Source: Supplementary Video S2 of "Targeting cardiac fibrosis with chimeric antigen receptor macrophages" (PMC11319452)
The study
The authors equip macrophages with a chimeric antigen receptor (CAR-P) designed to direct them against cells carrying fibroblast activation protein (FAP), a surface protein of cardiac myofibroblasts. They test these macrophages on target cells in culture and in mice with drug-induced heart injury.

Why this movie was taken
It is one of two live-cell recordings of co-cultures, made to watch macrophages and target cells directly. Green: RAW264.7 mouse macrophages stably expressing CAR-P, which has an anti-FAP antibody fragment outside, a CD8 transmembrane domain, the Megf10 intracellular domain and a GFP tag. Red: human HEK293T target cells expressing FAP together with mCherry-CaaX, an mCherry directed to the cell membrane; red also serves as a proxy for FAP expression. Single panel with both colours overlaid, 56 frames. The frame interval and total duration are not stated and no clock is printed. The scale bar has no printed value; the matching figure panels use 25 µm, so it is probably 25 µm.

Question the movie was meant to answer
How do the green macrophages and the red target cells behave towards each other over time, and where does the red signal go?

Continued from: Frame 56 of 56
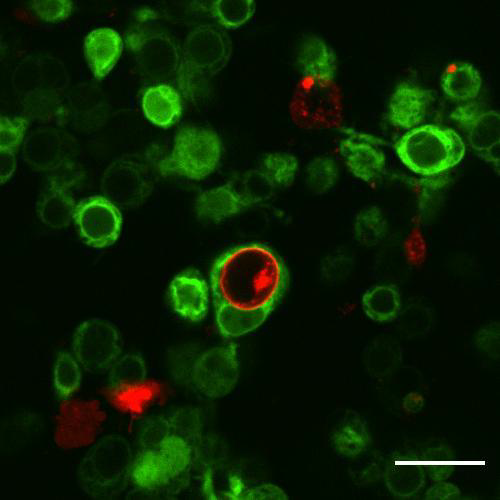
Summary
RAW264.7 macrophages are expected to use CAR-P to bind FAP on HEK293T targets. In related systems the Megf10 tail is phosphorylated by Src-family kinases (PMC6008046), probably recruiting Syk, to drive actin-based engulfment; none of these steps is imaged here. Times are frame numbers, as no interval is given; sizes assume a 25 µm bar.

Contacts exist from frame 1. From frame 3 a target body overlies or adjoins a broad lower macrophage. At frame 17 it comes sharply into focus as a ring with CAR-P-positive cytoplasm over it, and by frames 21–26 the rim down its outer side is clear, so when wrapping began is uncertain. The macrophage carries this cargo about 34 µm between frames 33 and 56, trailing a strand around frames 37–42. The target's mCherry-CaaX ring stays unbroken to frame 56, while its internal clump disperses and regathers.

Other contacts stay adhesive. One target remains tethered to macrophages, recoils around frames 46–48 and ends small, with its neck possibly severed. A thinly outlined target changes shape repeatedly and meets macrophages without being enclosed. Brightly filled targets stretch and touch macrophages, also without enclosure. One of these enters the plane in the lower cluster from about frame 30 and spreads, alive-looking, by frame 41.

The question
The movie answers partly. Macrophages crawl, touch and hold targets, but only one whole-cell engulfment is convincing (wrapped by frames 17–26, moving with its macrophage afterwards). There, mCherry enters a macrophage as an intact, membrane-bounded body. Smaller transfers are possible: a speck recurs within the CAR-P signal of the strongly expressing macrophage (clear in frames 5–7 and on and off to about 41), so it is probably ingested, and a body stays with an upper-right macrophage (frames 41–56), ending at its margin. Elsewhere, mCherry remains on living-looking targets, at macrophage edges, or leaves the focal plane. Nibbling is unproven, and degradation is not seen. A single plane cannot prove closure, and without control macrophages or FAP-negative targets, dependence on CAR-P–FAP binding is untested.

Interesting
1. The engulfed target keeps its outline for about 40 frames. Its phagosome may mature slowly, or the target may survive inside, even by its own invasion (entosis). In other cell-in-cell pairs, vacuoles holding live cells keep a fairly stable pH, which drops as the inner cell dies (PMC7822940). I am confident of the persistence, not the cause; mCherry's stability could mask digestion. LAMP1, a pH sensor and a viability dye would help.

2. Whole-cell uptake is rare here despite many long contacts. Earlier Megf10 CAR-P macrophages also ate few whole cells, about 2 per 100 macrophages in 4–8 h, but most took bites (PMC6008046). The engulfed target was round, but rounding is not enough: the thinly outlined and lower-cluster targets also rounded near or against macrophages and escaped, and some very bright targets were not enclosed. Adhesion or target condition may matter more than mCherry level, but this is a guess from one event; measuring surface FAP, adhesion and viability would test it.

3. The loaded macrophage shows two compartments before the cup is visible (frames 13–15) and again in frames 30–42. They match each other in residual CAR-P signal and are several times brighter than the target's interior, which favours two nuclei, through fusion or failed division, over a vacuole. Focus probably explains the later loss of one. Confidence is moderate; a live nuclear dye with z-stacks would decide.

